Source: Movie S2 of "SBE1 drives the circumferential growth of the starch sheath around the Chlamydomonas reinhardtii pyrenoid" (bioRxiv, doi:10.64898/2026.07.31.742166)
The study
The authors use confocal microscopy of living cells to follow starch around the pyrenoid, a CO2-fixing organelle in the chloroplast whose matrix can be surrounded by a sheath of starch plates. They also study a starch branching enzyme.

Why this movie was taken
Some cells divided during time courses set up to follow a change in CO2 supply, so starch could be followed through division. The cells are otherwise wild-type and express the starch marker STA2-Venus (green); magenta is chlorophyll autofluorescence. They were grown in minimal medium at 3% CO2, then kept on a slide under an agarose pad at air CO2 (0.04%) for 5 hours before the first acquisition, in constant light. The movie shows the cell of Fig. 2 and another dividing cell. The matching figure panels are maximum Z projections. Images were taken every 15 min; the printed clock runs from -75 to 255 min, with 0 set at full cleavage of the chlorophyll signal. Single panel, scale bar 5 µm.

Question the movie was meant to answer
What happens to the starch around the pyrenoid before, during and after cell division?

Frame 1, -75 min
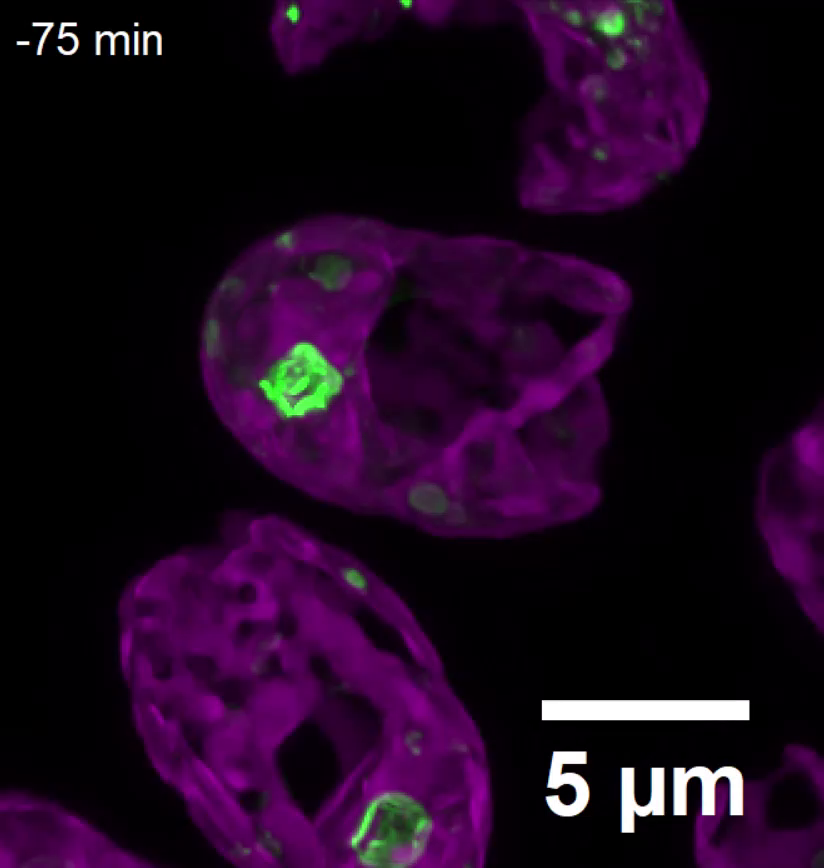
Each Chlamydomonas cell has a single cup-shaped chloroplast, outlined here by chlorophyll, with the pyrenoid in its thick base. From other work, the pyrenoid is a liquid-like condensate of Rubisco held together by the linker EPYC1. Thylakoid tubules that enter it deliver CO2, and starch plates around the matrix are thought to slow CO2 leakage when CO2 is scarce. STA2 is a granule-bound starch synthase, so STA2-Venus reports where this enzyme sits on starch, not starch mass directly. Division poses a problem: a fluid matrix can be pinched or partly dissolved and re-formed, but the solid plates must be split, opened, broken down or inherited whole, and any daughter lacking a sheath must build one.

After at least 5 hours at air CO2, the pyrenoids already carry starch. In the central cell, STA2 marks an angular, segmented shell about 2 µm across at the chloroplast base, consistent with several abutting plates around one pyrenoid. The cell below has a dimmer ring with a darker interior. Weaker, scattered bodies elsewhere in the chloroplasts are probably stromal starch granules, a separate pool. The central chloroplast is still one open cup with no cleavage through its base, so its sheath appears intact before division.

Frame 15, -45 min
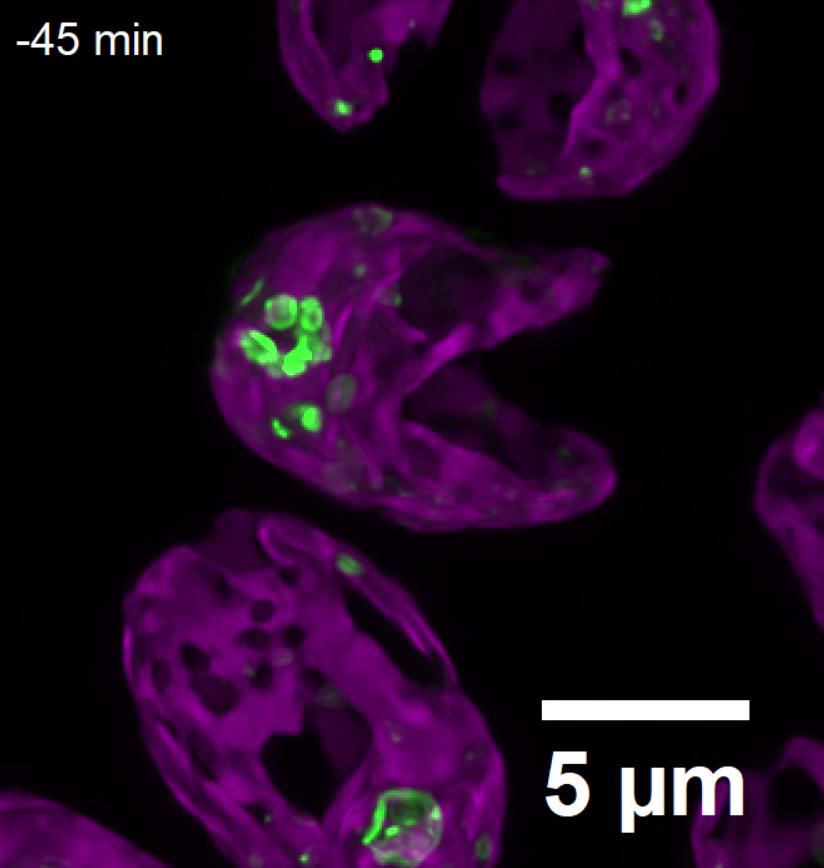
The dividing cell is opening its starch sheath before its chloroplast has split. By -60 min the compact shell in the central cell has loosened, with plates splaying outward; by -45 min it has become separate, bright-rimmed bodies. Most still cluster around a dark gap, but two or three now lie well apart, spreading the set over more than 3 µm. STA2 stays bright on the pieces, which argues for plates coming apart rather than wholesale starch breakdown, though remodelling of individual plates remains possible. A change of viewing angle alone would not separate them this far.

Meanwhile a deep cleft has advanced from the open end of the chloroplast, while its base is still continuous. The trigger could be loss of matrix-plate attachment or a change in the matrix, which is unlabelled here. In other work about two-thirds of daughter chloroplasts inherit matrix by fission, and some matrix disperses about 20 minutes before that (PMC10473226); newer imaging shows the condensate typically dissolving before each chloroplast division (PMC13086578). Here the plates first loosen about an hour before full cleavage, so matrix dispersal may not be the first step. The cell below, not cleaving, keeps its ring, so the opening is probably tied to division rather than to air CO2.

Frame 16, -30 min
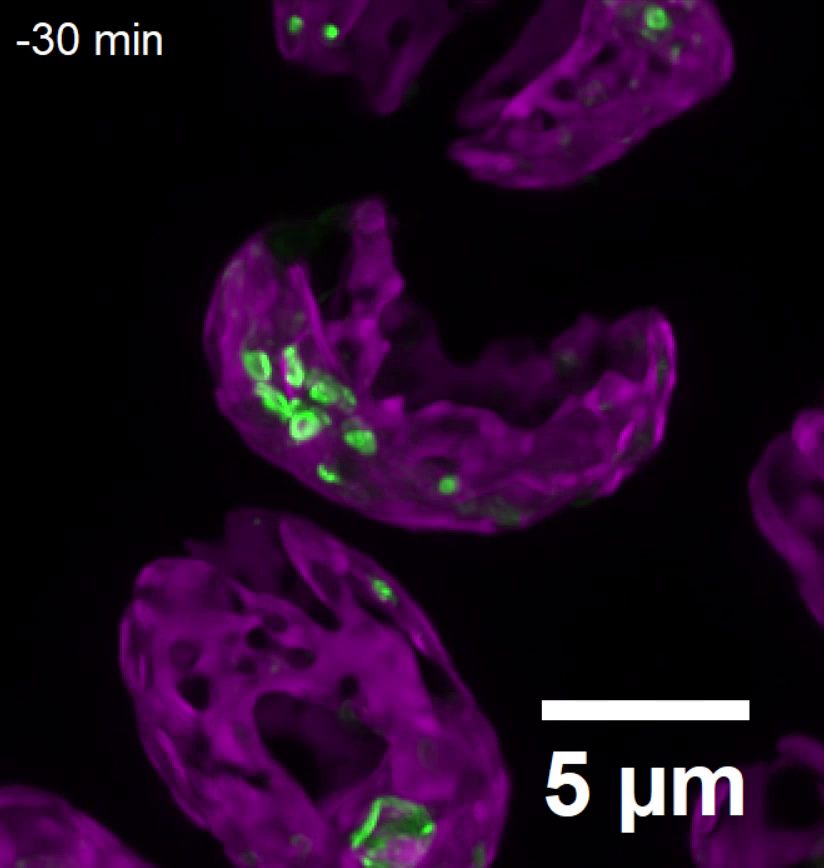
The dividing cell is dispersing its starch plates along the chloroplast base while the two chloroplast lobes swing apart into a wide crescent. The base still joins the lobes, so plate dispersal continues to run ahead of chloroplast cleavage. The dark gap the plates enclosed at -45 min is no longer clear. About five or six bodies lie loosely grouped towards one lobe, with a few strung out towards the other, and the whole set now spans about 5 µm. The outermost body could instead be a stromal granule.

Individual plates keep bright STA2 rims with dimmer centres, and their summed STA2 signal is no lower than in the closed sheath at -75 min, which again favours separation of solid pieces over wholesale starch breakdown. They are probably carried passively as the chloroplast reshapes, perhaps along with a deforming or partly dispersing matrix. The uneven spread suggests that plates are not being counted out equally, although partition is unfinished and the chloroplast has also turned. The cell below still holds a closed, faceted shell, although a small notch has now appeared between the lobes at the open end of its chloroplast, so it may be at an earlier stage of division.

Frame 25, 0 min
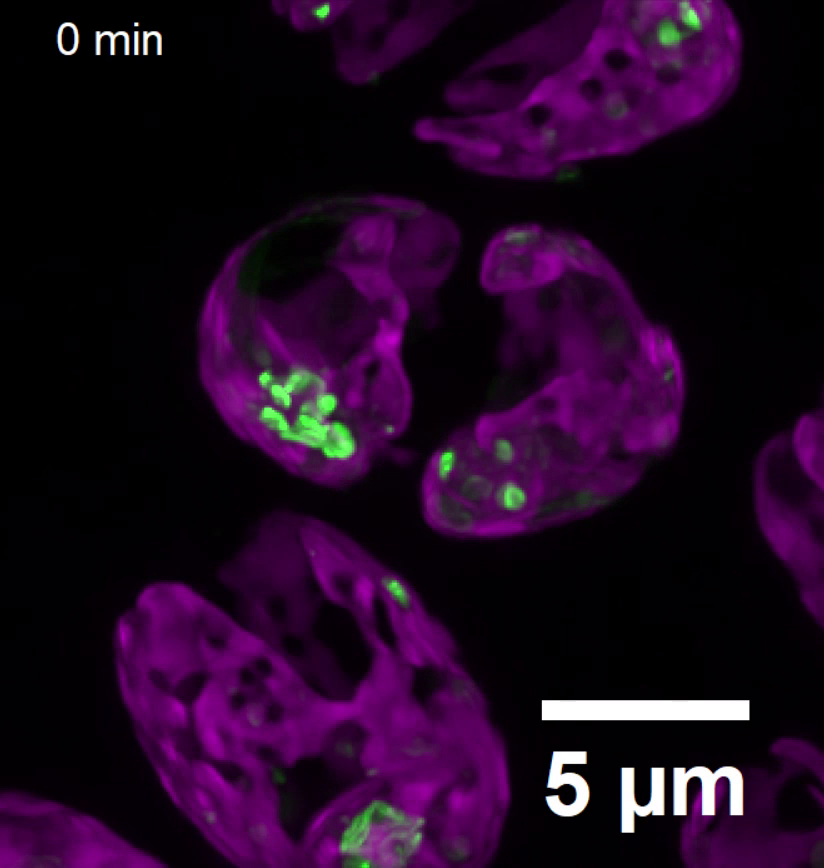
The chloroplast has finished cleaving, and the starch plates have been shared out unequally. By -15 min the base had narrowed to a thin bridge with plates already on both sides. By 0 min the chlorophyll is fully separated. One daughter keeps a crowded cluster of at least six bright bodies. The other has two bright bodies, one weaker one and a few faint outlines near its newly cut end, some of which may be stromal granules.

The furrow passed between dispersed plates, and no plate is seen being cut. Opening the sheath early probably clears solid starch from the cleavage path, leaving each plate's fate to its position. In other work, FtsZ-based machinery constricts the chloroplast.

The starch-rich cluster has no clear closed shell. Whether either daughter inherited matrix cannot be seen, but the starch-poor one probably needs new plates. The cell below still keeps its faceted sheath, although its chloroplast notch looks deeper, from either early cleavage or turning.

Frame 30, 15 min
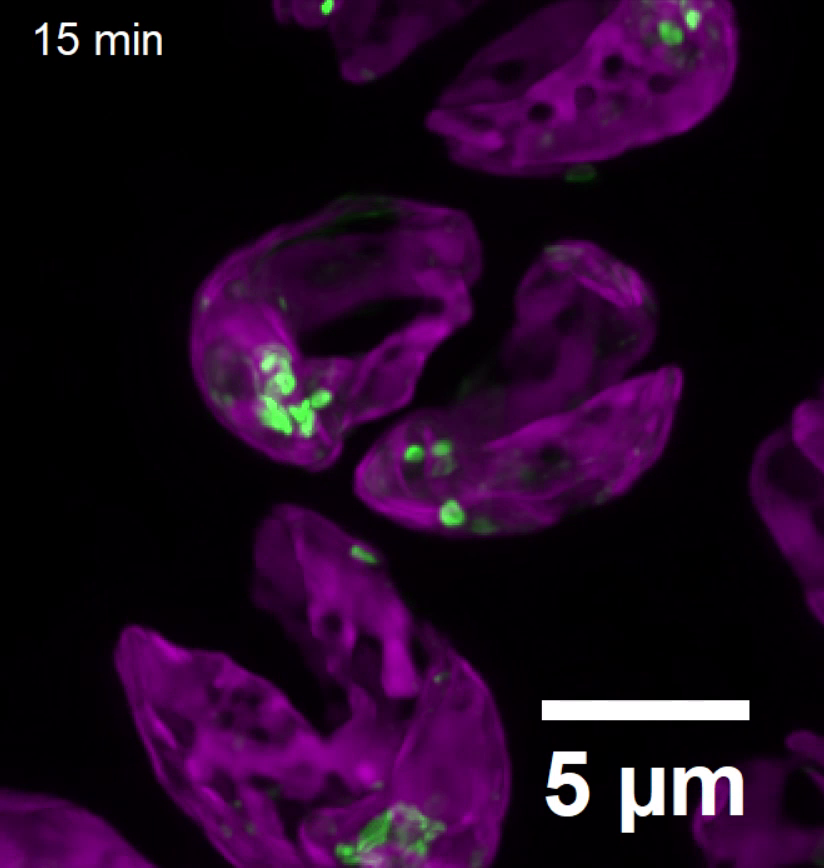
The lower cell now appears to be entering division and loosening its starch sheath. Its chloroplast cleft is wider and its lobes further apart, while its faceted shell has become an irregular, splayed set of plates spanning roughly 2.5 µm instead of 2 µm. Its chloroplast base still looks continuous, although it lies partly out of view. Turning could contribute, but this repeats the first cell's order. Both cells have spent the same time in air, so the later opening here strengthens the link to division rather than to time in air.

The two daughters are reshaping their separated chloroplasts into curved cups. The starch-rich one holds its plates in a slightly tighter group, but not yet a closed shell. The starch-poor one still has two bright bodies and one weaker one, with no obvious new plates. Two of these now lie beside a small dark gap, possibly a matrix site, though the matrix is unlabelled. The unequal inheritance thus persists, and any sheath rebuilding has barely begun.

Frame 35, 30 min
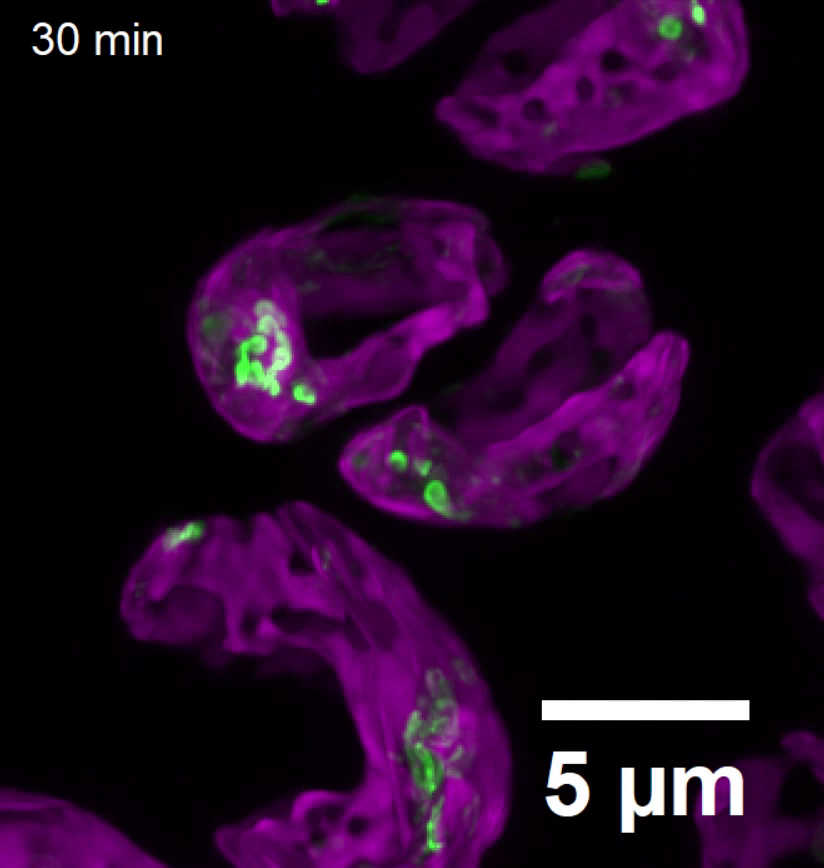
The second cell is now repeating the first cell's sequence, spreading its starch plates along the chloroplast base before cleavage. Its chloroplast has swung open from a cleft cup into a wide crescent, and its plates, splayed over about 2.5 µm at 15 min, are strung over roughly 4.5 µm. The visible base remains continuous. Turning alone is unlikely to explain both changes, which supports the earlier reading that this cell had begun dividing. STA2 still outlines the pieces, so the plates are probably carried along as the chloroplast, and perhaps the unseen matrix, deforms.

In the first division, the starch-rich daughter has gathered most of its plates into a compact, curved group, with one lying apart. This could be the start of reassembly around a matrix, but it is not a closed shell. The starch-poor daughter still has only a few marked bodies, slightly closer together. Its largest now shows a clear STA2 rim around a dim centre, either because the enzyme sits at the starch surface or because the body has turned.

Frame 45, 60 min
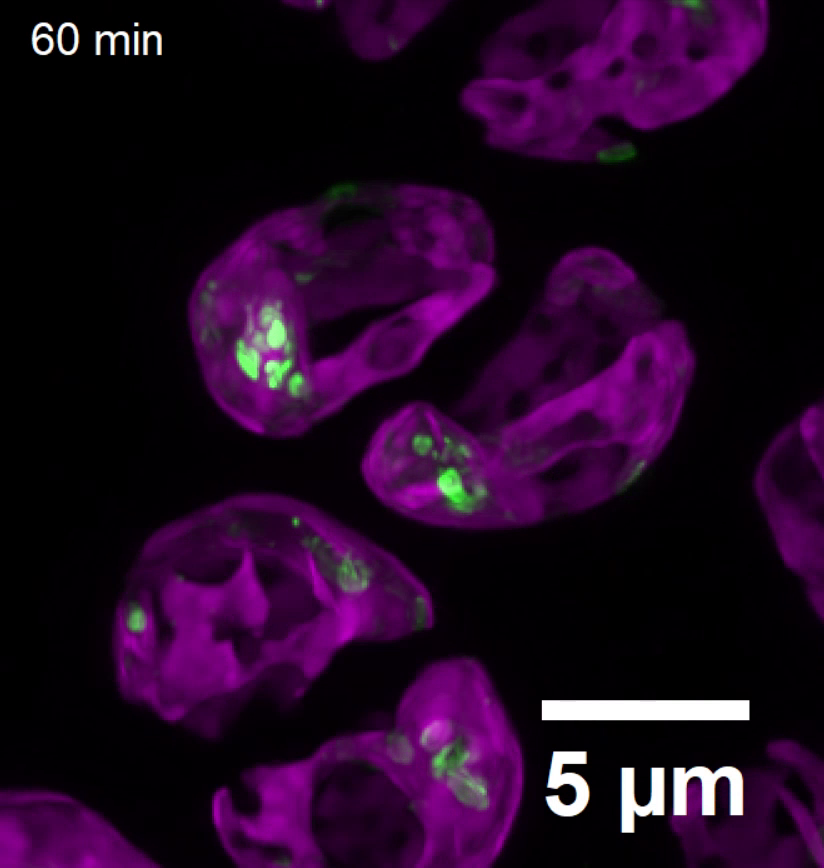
The second cell completes chloroplast cleavage, passing starch to both daughters. By 45 min its base had narrowed to a thin bridge, with rod-like plates, probably seen edge-on, already on both sides; by 60 min the chlorophyll is separate. This repeats the first cell's order: sheath opening, plate spreading, then cleavage between plates. One daughter holds a loose cluster of about four rounded bodies. Its sister has one dim, curled body and faint pieces near the cut end, with about half the STA2 signal its rods showed at 45 min. Turning from edge-on to face-on could explain much of this, but some loss of STA2 or starch is not excluded. The bright body at the sister's far end was there before cleavage and is probably a stromal granule.

In the first division, the starch-rich daughter has drawn its main plates into a group about 1.4 by 2 µm around a small gap; the outlying plate lies alongside but remains distinct. The bodies look more filled with STA2, although the brightest signal is clipped. The starch-poor daughter shows several small extra STA2 spots around its larger bodies, and its STA2 signal is about 40% above its level at 30 min, which favours early new starch or more enzyme on existing starch. Neither has a closed sheath.

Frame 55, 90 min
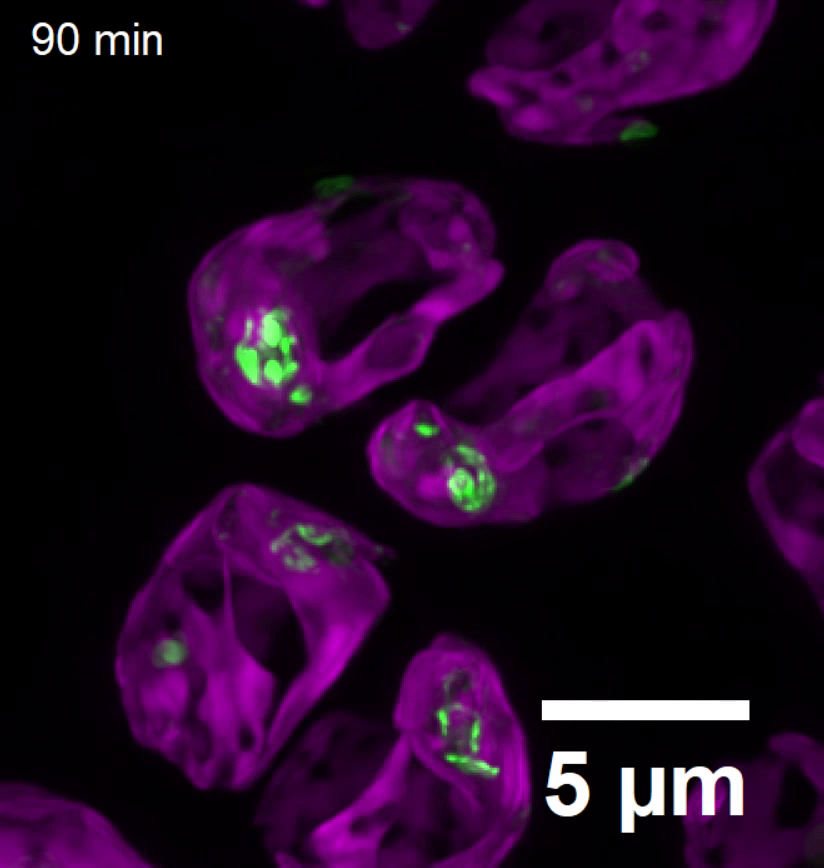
The daughters are now gathering starch around what are probably pyrenoid sites, and some are likely adding new plates. The clearest change is in the starch-poor daughter of the first division. Its scattered STA2 spots had become short arcs by 75 min and now form a rounded nest just over 1 µm wide, enclosing a bright-rimmed body, with one plate still apart. Its STA2 signal is now nearly twice that at 0 min. This favours new starch growth, though STA2 relocating onto existing starch, or turning, could contribute.

In the second pair, the daughter with the looser cluster now holds thin plates edge-on, framing three sides of a small dark gap, as expected if plates settle against a matrix. Its sister's curled body has become several curved pieces across about 2 µm. Both chloroplasts turned, so part of this is viewing angle.

The starch-rich daughter stays compact, with its thick plates set around a small central gap and one plate lying apart. No sheath is clearly closed.

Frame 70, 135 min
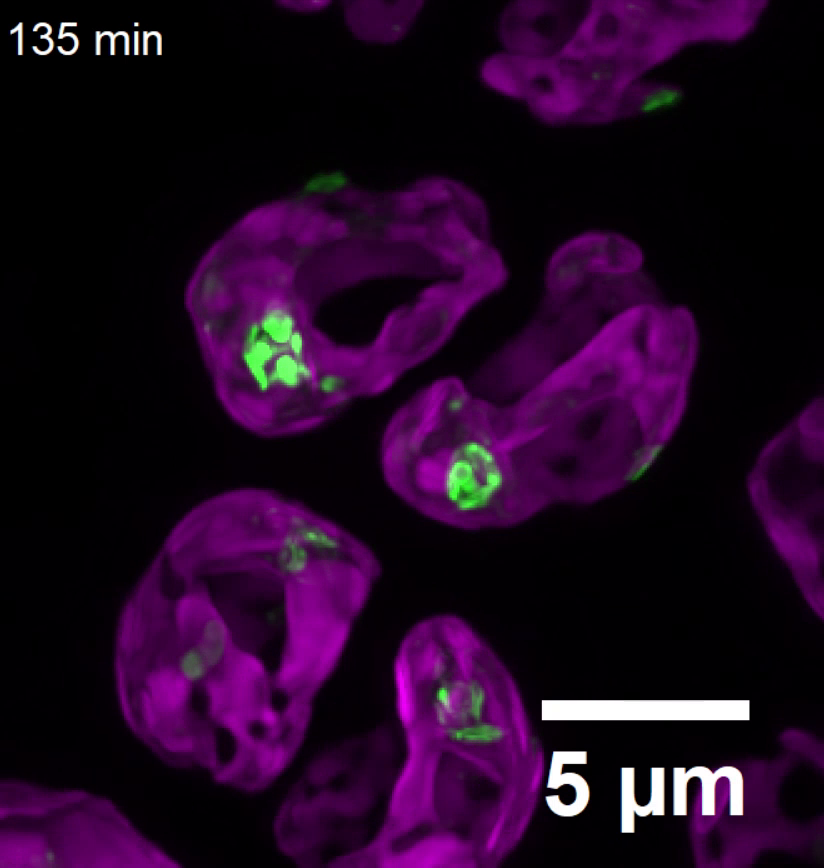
The starch-poor daughter of the first division is building what looks like a new, small sheath. Its arcs join into a faceted, nearly continuous STA2 ring by 120 min, and at 135 min the ring is about 1.3 by 1.6 µm, still enclosing or overlying the bright-rimmed body. Its STA2 signal has reached about 2.5 times that at 0 min, which favours new plates growing around a pyrenoid, perhaps alongside the inherited one, though a projection cannot prove closure. Its separate plate fades over the same period, through starch breakdown, STA2 loss or turning.

The starch-rich sister is also assembling a sheath, by a different route. Its thick plates keep a rounded arrangement about 1.6 by 1.9 µm, and fainter STA2 now spans the gaps between them; unmarked space inside the cluster has fallen from about a fifth at 0 min to under a tenth. New thin starch, small granules joining, or plates turning face-on could fill the gaps. One body still lies outside.

In the second pair, one daughter keeps its plates boxed around a site about 1 µm wide, now hazy inside, probably from a face-on plate, but its STA2 signal is about a third lower than at 60 min. Its sister's pieces change shape as the chloroplast turns, so new growth there is uncertain. A faint oval body just over 1 µm long has come into view beside the sister's bright stromal granule, probably another stromal granule.

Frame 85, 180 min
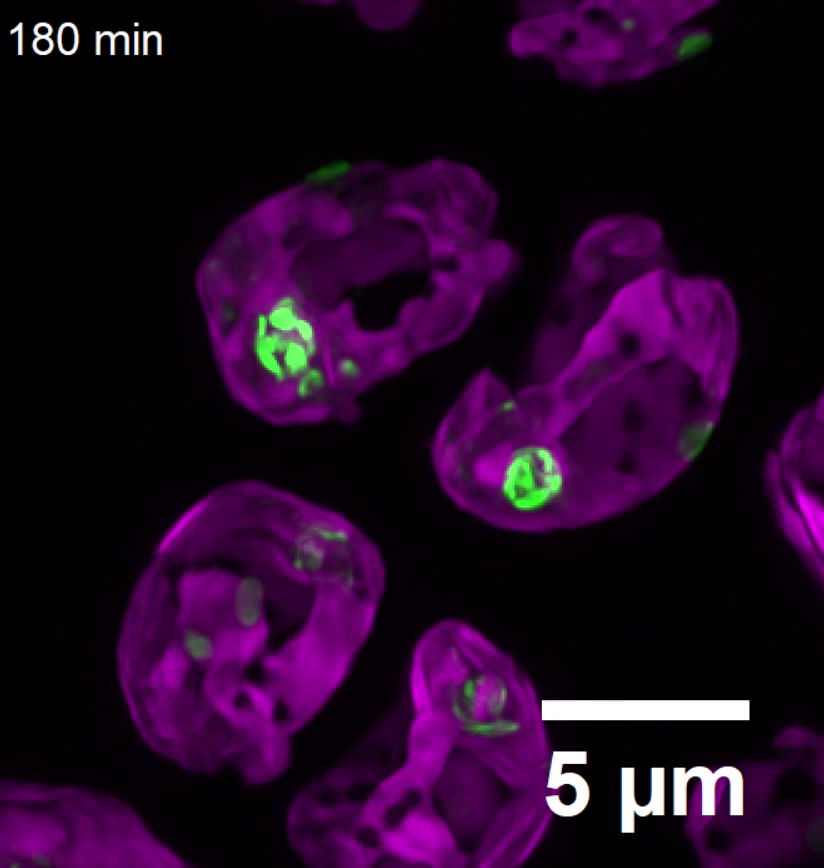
The starch-poor daughter of the first division is consolidating its new sheath. Its loose ring at 135 min becomes thicker and more filled by 165 min, and by 180 min it is a compact, rounded mesh of STA2-marked plates with about three times the STA2 signal it had at 0 min. The width stays near 1.4 µm, so plates are probably being added or thickened over the faces of a pyrenoid already there rather than around a growing one. More STA2 on existing starch, or plates turned face-on, could contribute. Its separate body persists as a small spot.

The starch-rich sister holds its thick plates around a site of almost unchanged width, with faint STA2 between them and only narrow gaps left. A second body, rimmed with STA2, now lies just outside, so not all starch has been taken into the sheath.

In the second pair, the boxed plates now curve into a partial ring about 1.2 µm across, with one plate lying alongside. The ring comes two hours after cleavage, but its daughter's STA2 signal has fallen to about 40% of that at 60 min, so rearrangement without net gain fits better than new growth. The sister's pieces outline a faint, rounded space, also dimming. The first pair gained signal in the same images, so general bleaching cannot explain this; local starch breakdown, STA2 loss or turning could.

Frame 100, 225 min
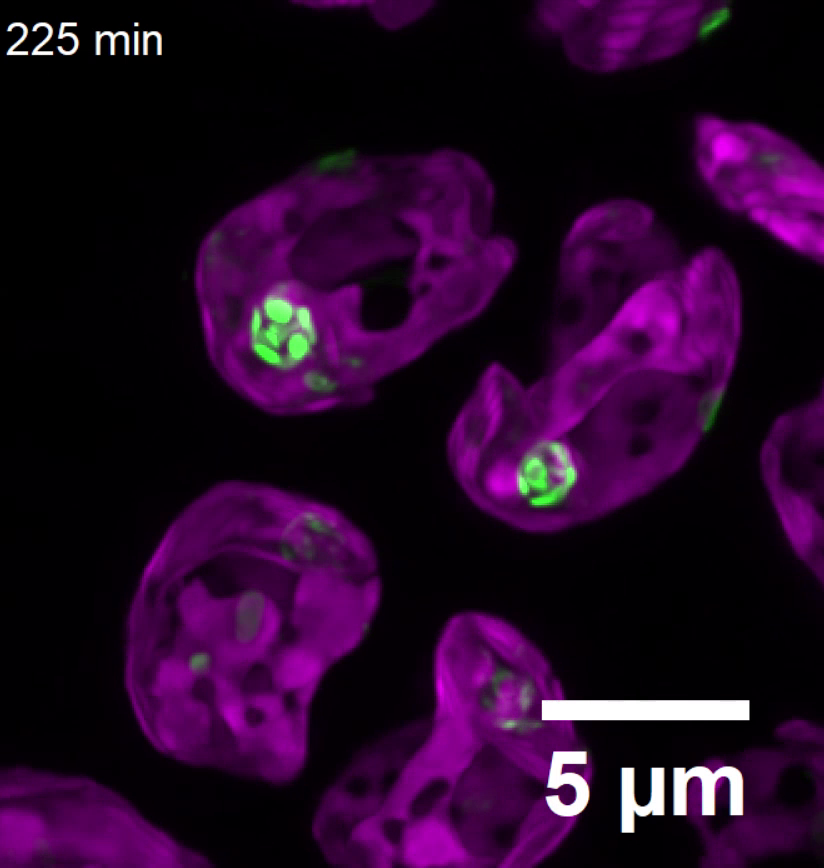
The starch-rich daughter of the first division has now closed most of the gaps between its thick inherited plates. From 195 min unmarked space takes up only about a twentieth of the cluster. By 225 min several bright, oval plates sit around the edge of a globe about 1.6 by 1.8 µm, with thinner STA2-marked outlines between them. The cluster is no wider than at 90 min, so this daughter has mostly filled in and settled a sheath it had already gathered. Inherited plates probably rest on a pyrenoid surface while new starch fills the gaps, although no matrix marker confirms this. Two weaker bodies remain outside, so recruitment is incomplete.

The starch-poor sister holds its width near 1.4 µm and now shows distinct plates around and across a rounded shell, supporting sheath maturation without clear pyrenoid enlargement. Its STA2 signal has stopped rising. Its separate spot thins and is lost from view, through breakdown, STA2 loss or turning.

In the second pair, the sister's faint pieces outline a rounded mesh about 1.5 µm wide, and the other daughter's partial ring looks less regular. Both have dropped to less than a third of their STA2 signal at 60 min. Sheath-like outlines therefore persist there while the marker is lost, through starch breakdown, weak STA2 replacement or turning, and net rebuilding is not supported.

